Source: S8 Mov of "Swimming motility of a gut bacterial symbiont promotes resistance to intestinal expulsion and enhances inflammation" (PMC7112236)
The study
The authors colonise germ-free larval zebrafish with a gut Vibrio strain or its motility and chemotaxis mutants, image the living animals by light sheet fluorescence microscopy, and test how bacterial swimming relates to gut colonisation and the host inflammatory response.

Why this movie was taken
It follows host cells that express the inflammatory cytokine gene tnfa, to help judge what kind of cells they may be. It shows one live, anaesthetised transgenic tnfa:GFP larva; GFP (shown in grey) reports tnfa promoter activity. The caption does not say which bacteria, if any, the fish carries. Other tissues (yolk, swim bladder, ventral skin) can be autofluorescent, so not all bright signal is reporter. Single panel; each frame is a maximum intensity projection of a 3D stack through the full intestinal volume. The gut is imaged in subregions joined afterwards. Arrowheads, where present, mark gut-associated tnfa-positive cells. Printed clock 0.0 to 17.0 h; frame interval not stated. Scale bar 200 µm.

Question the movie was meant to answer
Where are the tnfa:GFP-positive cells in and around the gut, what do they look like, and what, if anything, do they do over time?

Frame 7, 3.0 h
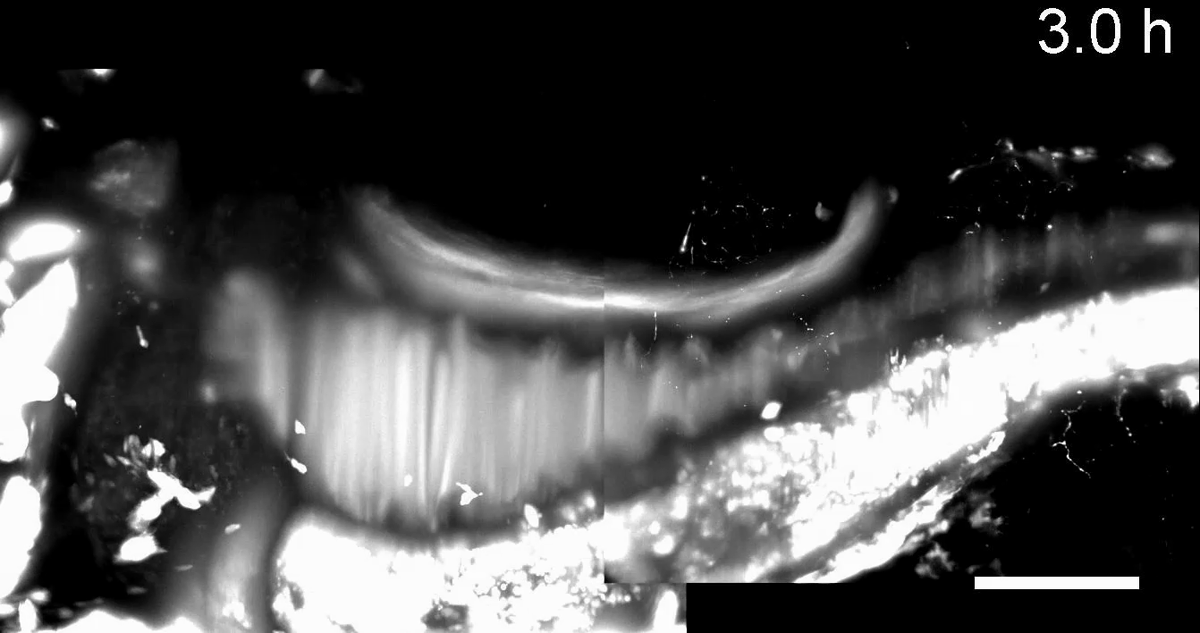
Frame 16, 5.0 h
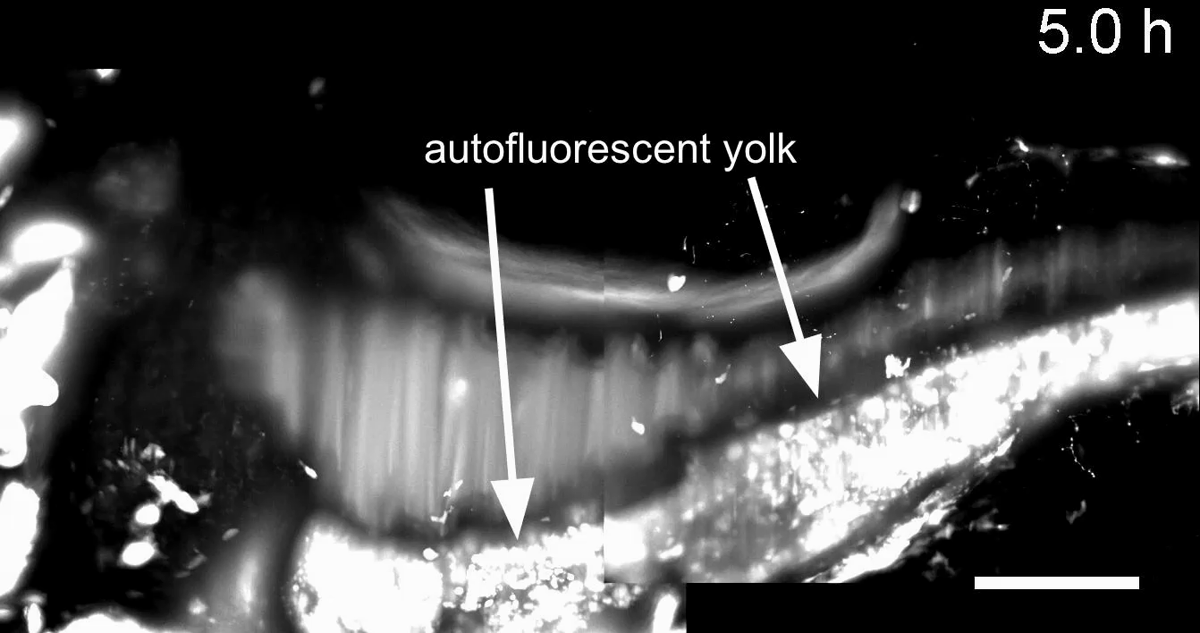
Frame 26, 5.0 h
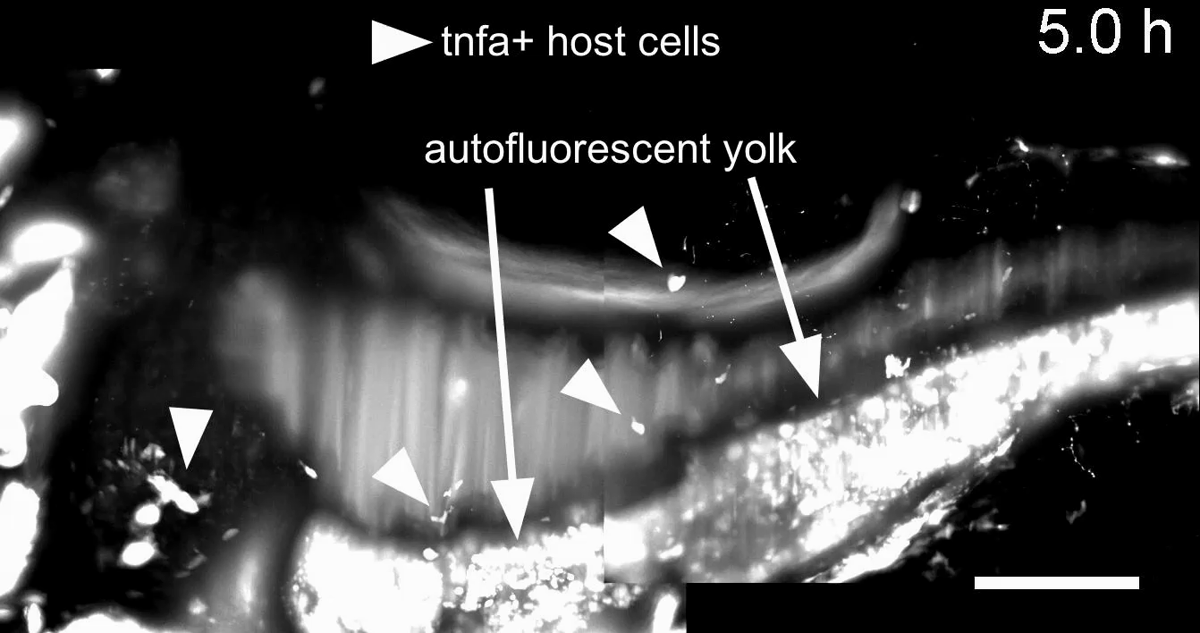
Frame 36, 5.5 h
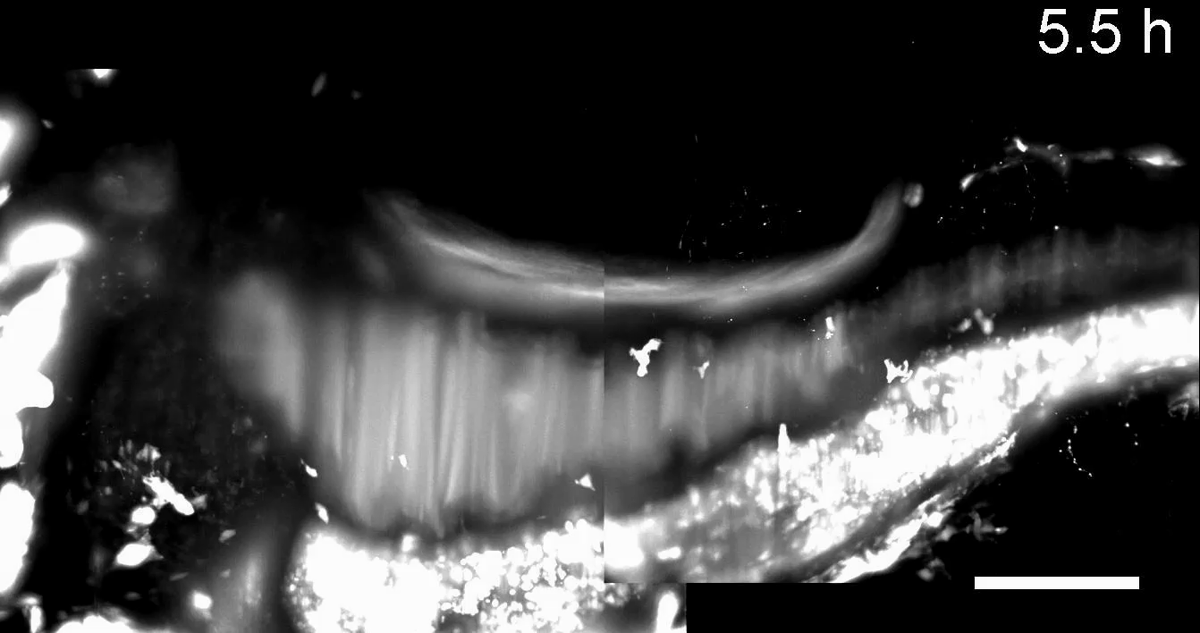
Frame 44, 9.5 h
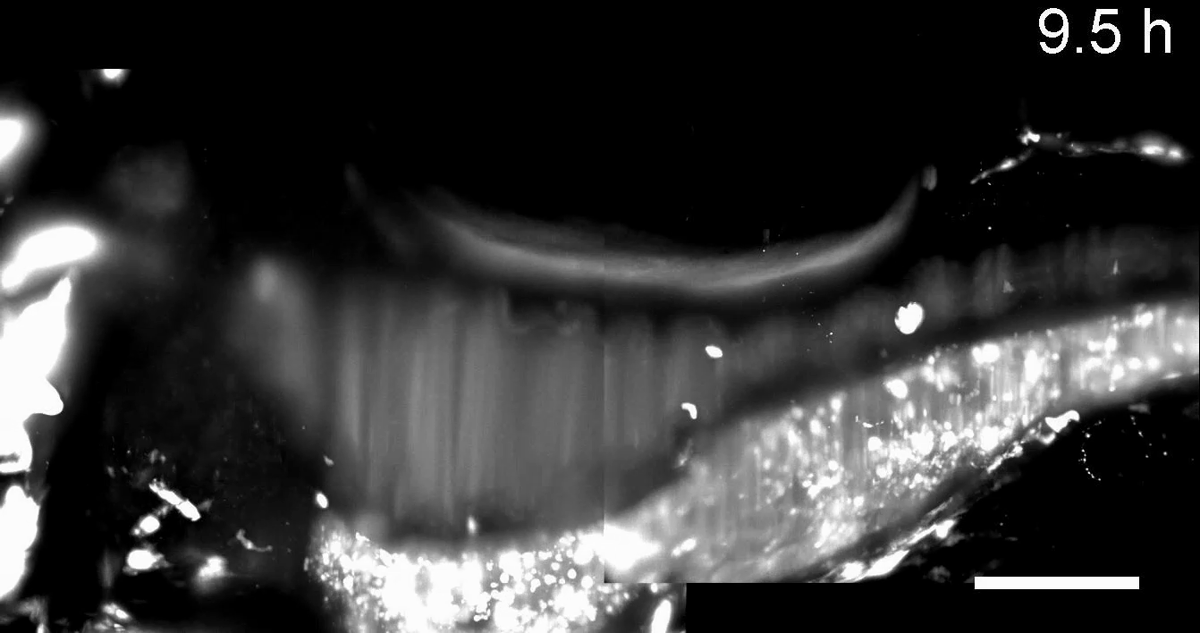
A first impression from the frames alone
One blurred tnfa:GFP body appears to move only tailward along the gut axis for about 4.5 h. Seen: a diffuse bright body in the front bulb at 4.0 h lies farther tailward at 4.5, 5.0, 5.5 and 6.0 h. A similar smooth body sits at the rear bulb at 7.0 h and farther back at 7.5 and 8.5 h. Steps are mostly about 65-160 µm per half hour, and no reversal is seen. Body identity is broken at 6.5 h, when none is clear. Inference: crawling cells nearby change shape and direction, whereas this one stays smooth and follows the gut axis. A shed or extruded tnfa-positive cell, or a cell clump, carried in the lumen would explain this. It would mean reporter-positive host cells can enter the lumen and be cleared with its contents. A leukocyte on the far wall, blurred by scatter, remains possible.

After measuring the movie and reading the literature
Glowing body drifts tailward along fish gut
In one living zebrafish larva a blurred glowing body moves step by step tailward near the middle of the gut outline for two stretches of about 2 and 1.5 hours, but the flattened single-colour movie cannot show whether it is inside the gut, whether it is one object throughout, or whether it is a host cell.

What is missing comes first. Whether this body is inside the gut needs optical sections, and whether it is a host cell needs a second channel; neither exists in this projected, single-colour movie. The event is one larva, and one or two objects.

The motion itself is real. From 4.0 to 6.0 h a faint smooth spot in the front bulb shifts tailward in 4 of 4 steps, about 27 µm and then 73-99 µm per half hour, at 10 or more robust standard deviations above the striped background. At 5.5 h it overlaps a fixed faint spot. At 6.5 h it is not found; the predicted place is masked. From 7.0 to 8.5 h a saturated smooth body moves tailward behind the bulb in 3 of 3 steps and is not seen at 9.0 h. Constant speed joins the segments to within about 20 µm, but measured the same way on both sides the contrast rises at least fourfold and the half-height area from 271 to 1238 µm2 between 6.0 and 7.0 h. One identity is possible, not shown.

The evidence for the lumen is weaker than it first looked. Against a midline drawn from frames without the body, it lies within 9 µm in 4 of 4 frames, inside a half-width of about 21 µm. But 13 of 41 other bright detections in the same stretch also lie within 7 µm of that line, against 2 of 4 for the body. Blur is not specific: a body outside the gut at 14.0 h is equally haloed, and deep tnfa-positive cells in the S10 stack have broad halos. Smoothness is not specific: a near-stationary sharp body beside it is as smooth.

The main rival is therefore nearly equal: a macrophage in the gut wall. The source paper found 93% of foregut-associated tnfa-positive cells to be macrophages, and the nearest paper I opened, from the same laboratory, shows macrophages moving from midgut to vent over hours. Autofluorescent luminal material is a further option; the authors say such signal rarely passed their thresholds.

The source paper does not describe this body in the passages and figures opened, and its measurement removed the gut interior. Transport of luminal content is known, and host cells in gut lumens are known in kind (abstracts).

I give luminal carriage about 48%, a wall leukocyte about 45%, and specifically a tnfa-positive host cell carried in the lumen about 23%. The original z-stacks at 7.0-8.5 h would settle the depth.

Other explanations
1) Leukocyte crawling in or around the gut wall, blurred by depth; about 45%, nearly equal. For: 93 ± 12% of foregut-associated tnfa-positive cells were macrophages (18 cells, 3 animals); in S10 tnfa-positive cells at 230-260 µm depth have halos of about 41-45/20-25/5-9 grey, wider than many shallow ones, though not all; the same lab later showed macrophages shifting from midgut to vent over hours; steps of 0.9-5.4 µm/min are ordinary for crawling leukocytes (established knowledge). In this movie a body outside the gut at 14.0 h is also saturated and haloed (107/62/37), and the near-stationary sharp body at x ~902 is equally smooth (solidity 0.95-0.97 at 8.0-9.0 h), itself within 8 µm of the axis in 4 of 10 detections. Haloed bodies at 10.5, 11.5, 12.0 h lie +60, -4, -65 µm off an extrapolated midline. Against: no turn or visible protrusion in either segment, though blur could hide protrusions.
2) Two different objects before and after 6.5 h; about 45%, independent of 1. For: missing frame; contrast at least 4 times higher (40 to 159 or more) and half-height area 271 to 1238 µm2 between 6.0 and 7.0 h. Against: extrapolation lands within about 20 µm.
3) Autofluorescent luminal clump: a subset of the luminal reading, about 20% overall; single channel. The authors say green gut-interior autofluorescence rarely passed their thresholds.
4) Stripe, seam or drift artefact for the body as a whole: under 5%; fixed features stay put while it moves. The 5.5 h point alone is partly contaminated.

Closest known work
Nearest opened paper: PMC11708011, same lab and Vibrio: over 13-26 h macrophages leave the midgut and gather near the vent; tnfa:GFP also seen in other cells, including posterior epithelial cells. Same: tailward shift of host cells along the gut over hours. Differs: population counts of macrophages, not one body near the lumen axis. Left as new: only the single blurred body's path, and only if luminal.
PMC7112236 (source, opened): bacterial masses packed and expelled; same lumen transport, not host cells.
PMC6155399 (opened): dye moves from bulb by peristalsis and clears within 24 h; no host cells.
PMC12669248 (opened): gut epithelial homeostasis; returned passages did not describe shed reporter cells.
Abstracts only: PMC9027054, PMC4441880 (epithelial shedding), PMC10337893, PMC3321032 (luminal neutrophils in Salmonella gut infection).

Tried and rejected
Axis position as strong evidence: weakened. A hand-listed control gave 3 of 14 others within 7 µm; an automatic control gave 13 of 41, and a body-free midline left only 2 of 4 body positions within 7 µm. Blur as proof of lumen: rejected. Smoothness as proof of passivity: rejected. Recovering the body at 6.5 h: failed, masked. First automatic body list was empty because of a bad region limit, corrected in a check. Lumen width per frame, to look for a contraction: too noisy. Following the body after 8.5 h: not seen 9.0-10.0 h; later haloed bodies cannot be linked.

